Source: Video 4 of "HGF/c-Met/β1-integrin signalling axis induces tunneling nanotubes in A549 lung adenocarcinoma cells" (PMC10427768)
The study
The authors work with cultured A549 human lung adenocarcinoma cells and study tunneling nanotubes (TNTs), thin cytoplasmic extensions that connect distant cells without adhering to the substratum. They test how hepatocyte growth factor (HGF) and its receptor c-Met relate to these structures.

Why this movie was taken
It is part of the functional description of TNTs in HGF-treated cells. Two separate populations were loaded for 30 min, one with DiO, a lipophilic dye that labels membranes and vesicles (green), the other with a red mitochondrial dye (cytopainter). They were seeded together 1:1 and treated with HGF (100 ng/ml, 24 h). Single panel: green and red fluorescence merged on a transmitted-light image (grey; called DIC in the movie caption, phase contrast in the related figure). The long thin strand between an upper and a lower cell is the TNT. One frame every 10 min, 28 frames, clock from 00:00:00 to 04:30:00 (h:min:s). Scale bar 20 µm.

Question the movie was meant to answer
Does labelled material move between cells joined by a TNT, and if so, which label and in which direction?

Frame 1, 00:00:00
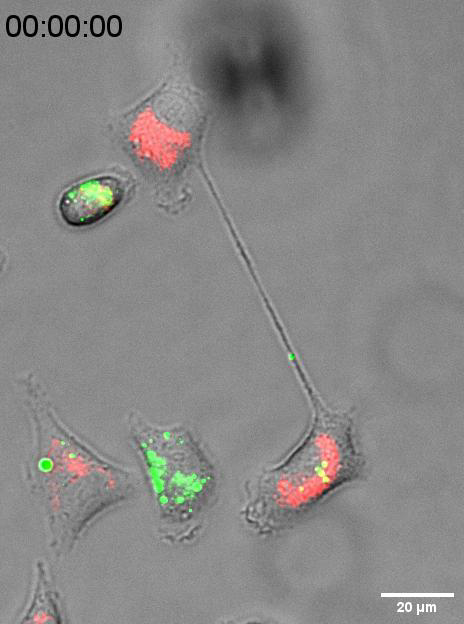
These A549 cells were exposed to HGF, which activates the receptor c-Met. In epithelial cells generally, c-Met signalling remodels actin and promotes scattering, and here the cells lie apart with ruffled margins. Two of them are joined by a straight, apparently taut TNT about 70 µm long, consistent with a bridge suspended above the substratum. In other work, TNTs are built around F-actin, thicker ones may also contain microtubules, and motors can carry vesicles or mitochondria along them. The movie tests whether this bridge carries cargo, and which way.

Both connected cells have dense mitochondrial dye beside the nucleus, so both probably come from the mitochondria-labelled population. Mitochondrial exchange between them would be hard to recognise unless labelled material appears inside the bridge. DiO is more informative: the lower cell holds a few DiO-positive vesicles among its mitochondria, the upper cell shows none, and one DiO punctum sits in the TNT about 15 µm from the lower cell. Its direction cannot be read from one frame.

The lower cell probably acquired its DiO before filming, perhaps from the heavily DiO-loaded neighbour, by contact, another TNT or uptake of released vesicles or free dye. Other nearby cells also carry both labels, so double labelling alone does not prove TNT transfer.

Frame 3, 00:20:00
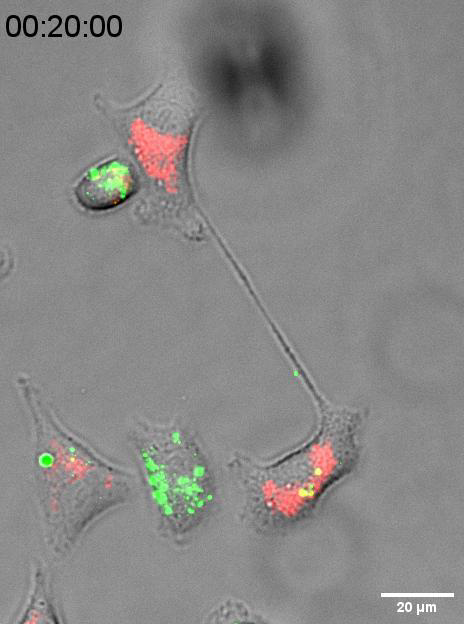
The upper cell is advancing toward its partner along the TNT, and the bridge shortens from roughly 73 to 60 µm while staying straight. Its ruffling margin spreads down to the bridge base and its mitochondria extend the same way, so it is probably crawling toward its partner and absorbing the base of the TNT into its body. A straight bridge at changing length suggests the tube is under tension and its membrane and actin can be taken up.

The DiO punctum ends about 4 µm closer to the lower cell and about 10 µm closer to the upper one, as if both ends were taking up tube around it. It also keeps its place, roughly 20 µm from a paler stretch of the tube, so it is probably drifting with the tube's own membrane or cytoskeleton rather than running along it. The punctum lies at the tube's edge, so it may be on the surface rather than inside; in laryngeal carcinoma cells, cargo has been seen moving both inside such tubes and along their outer surface [PMC4063716].

The rounded, DiO-rich cell now abuts the upper cell, which still shows no DiO. Any later DiO there could come from this contact rather than the TNT.

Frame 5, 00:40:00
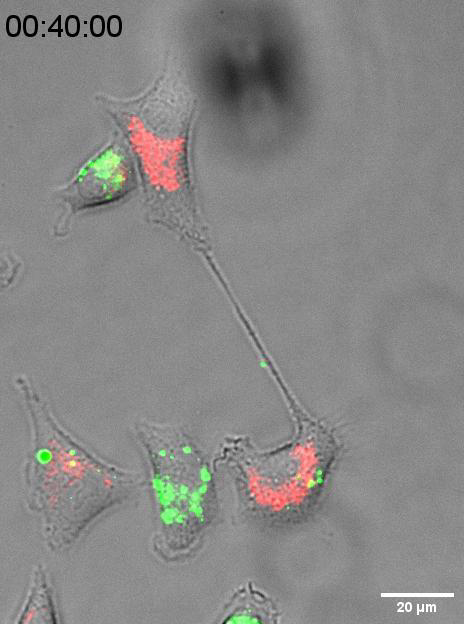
The upper cell is still taking up the bridge, but mostly in one burst: a knot of ruffled membrane engulfs the TNT base in the first 10 minutes, then settles into a tapered front. The free span shortens from about 60 to 52 µm yet stays straight as the lower cell shifts and swings it sideways, consistent with tension and uptake of slack.

The DiO punctum is now about 17 µm from the lower cell, up from 11, while its distance to the upper cell falls by about 14 µm. It keeps its place about 20 µm from the same paler stretch of tube, so the punctum has probably not turned round within the tube. More likely the whole strand is being drawn into the upper cell while the lower cell, which had been taking tube up, now lets it out. The punctum's place at the tube's edge still leaves inside and surface both open.

The lower cell's ruffles reach the DiO-loaded neighbour by 40 minutes, opening a non-TNT route for dye. Its existing DiO vesicles have already shifted to the far side of its mitochondria, probably internal trafficking rather than new arrivals. The rounded DiO-rich cell spreads out beside the upper cell, which still shows no DiO.

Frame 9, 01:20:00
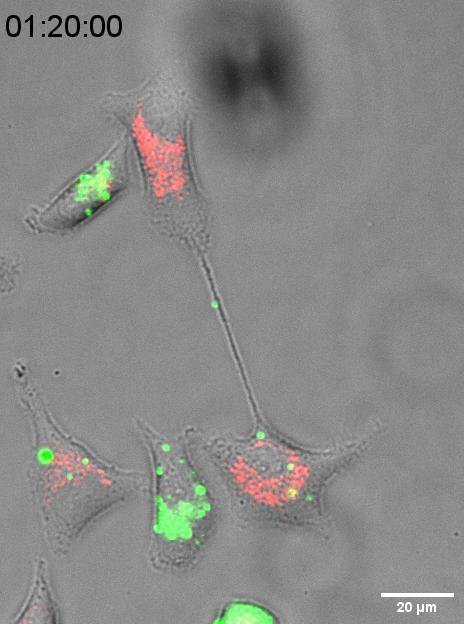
The DiO punctum now travels persistently toward the upper cell, closing from about 35 to 15 µm at a nearly constant 5 µm per 10 minutes. The bridge shortens by only a few micrometres while the punctum recedes from the lower cell by about 17 µm, so uptake at the upper end must be matched by new tube from the lower end, or the punctum must move along the tube. The first fits better: the paler stretch about 20 µm ahead travels at the same pace and reaches the upper cell's base around 01:00. The upper cell therefore seems to reel in the strand, membrane and cytoskeleton together, while the lower cell pays it out, carrying the punctum along at about 0.5 µm/min. Motor transport is not excluded, and the punctum could still be riding on the surface.

The lower cell rearranges its DiO vesicles too: they move along its mitochondria from the far side, and by 01:10 one sits at the TNT base, where it remains. This may be a second cargo approaching the tube, but it has not entered. As the cell extends an arm away from its DiO-loaded neighbour, its mitochondria stay around the nucleus. The TNT shows no mitochondrial dye, and the upper cell still has no DiO, so delivery is not complete.

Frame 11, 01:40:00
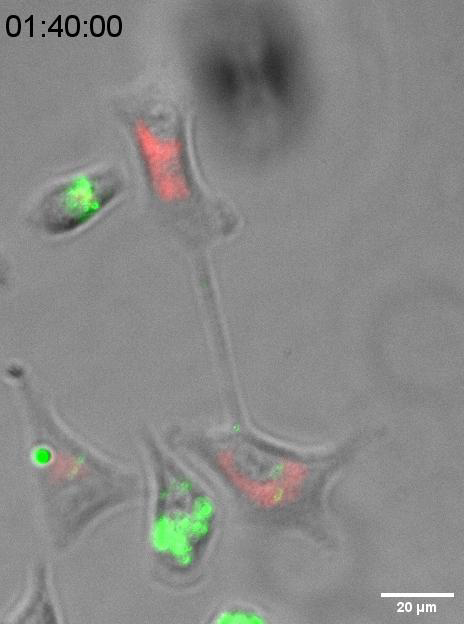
The DiO punctum keeps moving toward the upper cell, closing from about 15 to 9 µm from the bridge's upper end. Because the TNT shortens by only about 2 µm while the punctum recedes from the lower cell, the punctum is moving relative to both ends. Its last 10-minute step looks shorter, perhaps a pause or slower flow, but the 01:40 frame is out of focus, which blurs positions and also explains the fainter DiO and smeared mitochondria; neither implies cargo or dye loss.

The TNT's lower attachment slides sideways along the cell by about 6 µm, and the DiO vesicle at the base moves with it without entering. This suggests the vesicle is held in the cortex or cytoplasm pulled along by the tube under tension.

The upper cell pushes out a ruffled lobe beside the TNT, and its DiO-rich neighbour shortens and pulls away, apparently ending their contact. The upper cell still shows no DiO, so neither route has visibly delivered dye.

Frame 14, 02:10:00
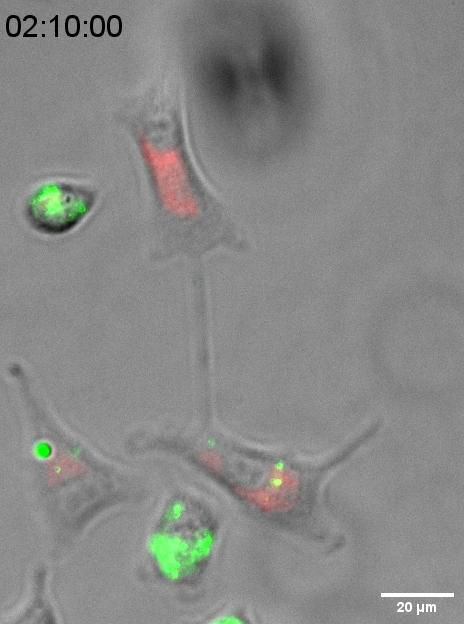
The DiO punctum appears to stall just short of the upper cell. It is badly out of focus, but a very faint DiO trace remains in the TNT about 5–9 µm from the upper end through 02:10, so it has probably slowed rather than detached or entered; the upper cell itself still shows no distinct DiO. The other candidate cargo moves away from transfer: the DiO vesicle at the lower base follows the attachment sideways, then sits about 4 µm inside the lower cell, near its mitochondria. It was probably held in the cortex or cytoplasm near the base.

The bridge stays straight while its lower attachment slides about 8 µm and its length falls from roughly 49 to 46 µm, as expected if tension moves the attachment and slack is taken up. The upper cell spreads its lobe into a broad front around the TNT.

The lower cell elongates, extending a new arm, and its DiO vesicles regroup among the mitochondria; their brightening partly reflects better focus. Both DiO-rich neighbours round up and pull away, making direct contact a less likely route for new dye.

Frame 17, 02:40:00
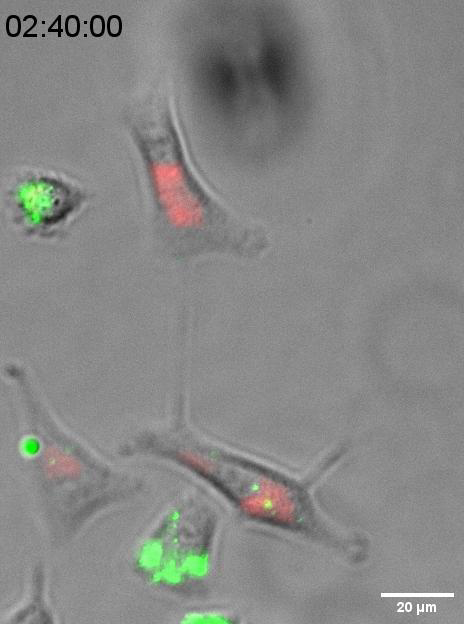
The DiO punctum probably reaches the upper cell in this interval: by 02:40 a faint DiO signal sits at that cell's margin beside the TNT's upper base, where the trace last seen in the tube was heading. It is too defocused to tell whether the material is inside the cell or on it, and the gap in tracking makes its identity probable, not certain.

The TNT stays connected while both attachments slide about 3–8 µm the same way along the cells. The straight bridge shortens only slightly, from about 46 to 44 µm, so this is mostly lateral repositioning, consistent with a mobile tube under tension. It looks fainter by the end, through thinning or a change in focus.

The lower cell's DiO vesicle does not follow: the base moves away until they are about 13 µm apart, and the vesicle remains beside the mitochondria. This weakens the earlier idea that it was held near the base. The brighter vesicles also stay perinuclear, so none is seen loading into the tube.

The upper cell extends a lobe sideways as its mitochondria shift toward the front, suggesting it is repolarising. The lower cell shortens the arm pointing toward the upper cell's side and lengthens the opposite end, while its DiO-rich neighbour spreads back toward it, potentially restoring a contact route.

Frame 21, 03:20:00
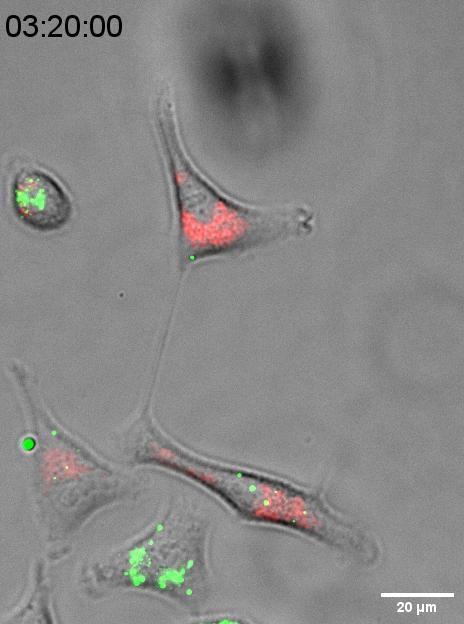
The upper cell now bears a distinct DiO punctum at its margin, about 4 µm from the TNT base. It is probably the punctum followed along the tube; sharper focus reveals it now, and the faint signal already at this base at 02:40 points to earlier arrival. This supports movement of DiO-labelled material toward the upper cell, though not its loading from the lower cell, and the punctum may be inside the cell or on its surface. The upper cell's DiO-rich neighbour remains well separated, favouring the TNT, though earlier contact is not excluded.

The upper cell extends a ruffled lobe sideways, its mitochondria shift that way and its rear narrows to a tail, consistent with polarised migration. The lower cell withdraws its side arm. The lower attachment slides about 9 µm toward that cell's end, which is drawn into a cone; the straight tube tilts and shortens from about 45 to 39 µm, consistent with tension. No mitochondrial dye is visible in the tube, so mitochondrial transfer remains unsupported.

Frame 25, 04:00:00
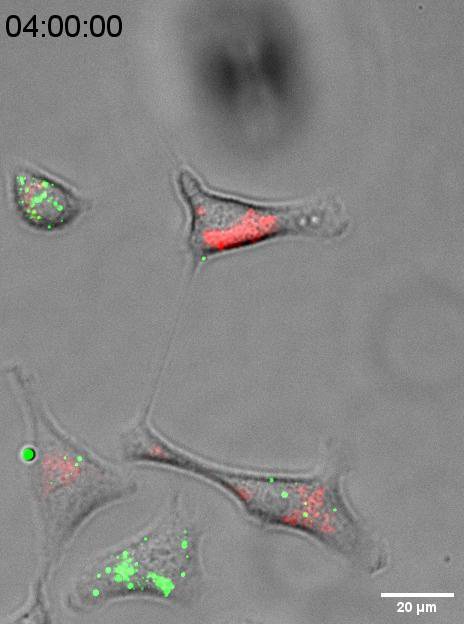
The upper cell completes a migratory step: its tail retracts about 20 µm, accelerating after 03:40 and leaving a thin retraction fibre as adhesions probably release. Its leading lobe extends about 10 µm the opposite way and the mitochondria follow. Bright round bodies in the lobe may be macropinosomes formed from ruffles.

The DiO punctum stays at the upper cell's margin beside the TNT base, moving only about 3 µm sideways with it. It is therefore retained there, but not visibly carried inward. By 04:00 it sits right at the cell edge, so arrival is supported and internalisation is not.

The lower cell's body shifts about 9 µm away from the tube, taking its DiO vesicles along, while its TNT-bearing end stays put and the neck between narrows. The bridge remains straight and has stopped shortening (about 39 to 41 µm), plausibly because the cells now pull against it. No mitochondrial dye appears inside the tube.

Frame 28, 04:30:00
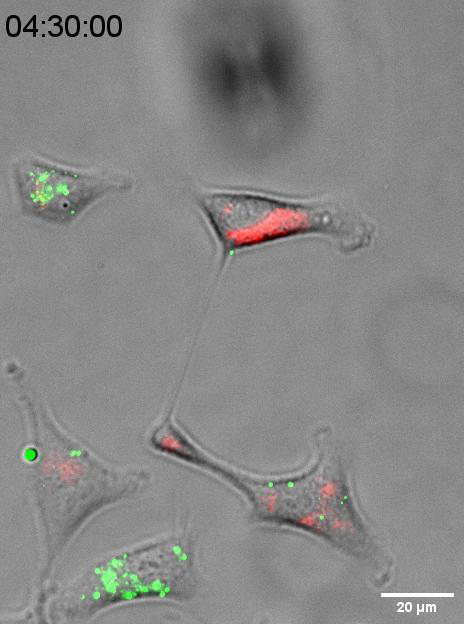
The two cells now shift the same way with the TNT suspended between them. The upper cell retracts the remaining tail stub in the first 10 minutes, then carries its body, mitochondria and front forward about 8 µm, as in continued migration. The lower cell's TNT-bearing end, stationary until now, is drawn about 6–7 µm along and narrows, probably through adhesion release with pull from the tube, its own contraction, or both. The bridge stays straight and lengthens only about 2–3 µm.

The DiO punctum travels with the upper cell, still at its margin beside the TNT base. This supports stable attachment or retention, but not internalisation, and its original loading into the tube was never seen. Mitochondria compact behind the lower base but none visibly enters the tube: the movie supports slow DiO transport along with the TNT toward the upper cell, not mitochondrial transfer.

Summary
Two HGF-treated A549 cells stay joined by one TNT throughout while both crawl and change shape. The bridge shortens from about 73 to 52 µm by 00:40, as the upper cell advances and its ruffled margin takes up the base. It continues to about 39 µm near 03:20, then lengthens slightly. It remains straight while its attachments slide along the cells, consistent with a suspended tube under tension whose membrane and actin can be remodelled.

One DiO punctum, already in the tube at 00:00, drifts about 4 µm toward the lower cell, then from about 00:30 recedes from it and approaches the upper cell at about 0.5 µm/min. Until about 01:00 it keeps a steady 20 µm from a paler stretch of tube, so tube and punctum probably move together. From 01:40 poor focus leaves only faint traces: one in the tube 5–9 µm short of the upper cell until 02:10, then one at that cell's TNT base by 02:40. A sharp punctum lies at the same margin from 03:20 to 04:30. The upper cell meanwhile repolarises sideways, its lobe growing from about 01:40, and its tail is retracted by 04:10. The lower cell's body moves away from its TNT-bearing end, which is later drawn along the upper cell's direction.

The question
Partly answered. DiO-labelled material moves with the TNT toward the upper cell: frames 00:40–01:40 show the travel, 02:40 the probable arrival, and 03:20–04:30 a punctum retained at that cell's margin. Poor focus weakens the track after 01:40, so its identity is probable, not certain. The punctum was in the tube at the start, so its donor is unknown; its place at the tube's and cell's edges leaves open whether it was ever inside. No mitochondrial dye is visible within the bridge. Because both connected cells carry that dye, mitochondrial exchange would be hard to recognise, so its absence cannot be claimed.

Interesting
1. The strand may work as a conveyor. The punctum and the paler stretch ahead of it approach the upper cell together while the bridge changes length little, as if that cell reels tube in and the lower cell pays it out. The early change of direction would then be the lower cell switching from taking up tube to releasing it. In a companion recording, vesicle-like swellings bulge a TNT and move faster, about 1.5–3 µm/min. Confidence is moderate, because tube contrast depends on focus. Photobleached marks on a membrane and an F-actin label, imaged every few seconds in 3D, would show whether wall and core flow with the cargo.

2. The TNT's contrast falls several-fold and stays low after the cells return to focus at 03:20. The tube may have lost cytoplasm or core, or may lie above the focal plane; the spacing of its bright edges gives no clear sign of narrowing. Confidence in thinning is low. Electron microscopy or 3D imaging of a membrane label could measure width, with microtubule labelling to test for core loss.

3. The lower cell keeps a mitochondrial cluster at its TNT-bearing end, separated by a narrow neck from the main body at 04:30, as this end is drawn along. The cluster may supply local energy or simply be trapped, and the tube may transmit force. The arrangement is clear, its function a guess. Laser-cutting the TNT while imaging adhesions and mitochondria would test recoil and redistribution.

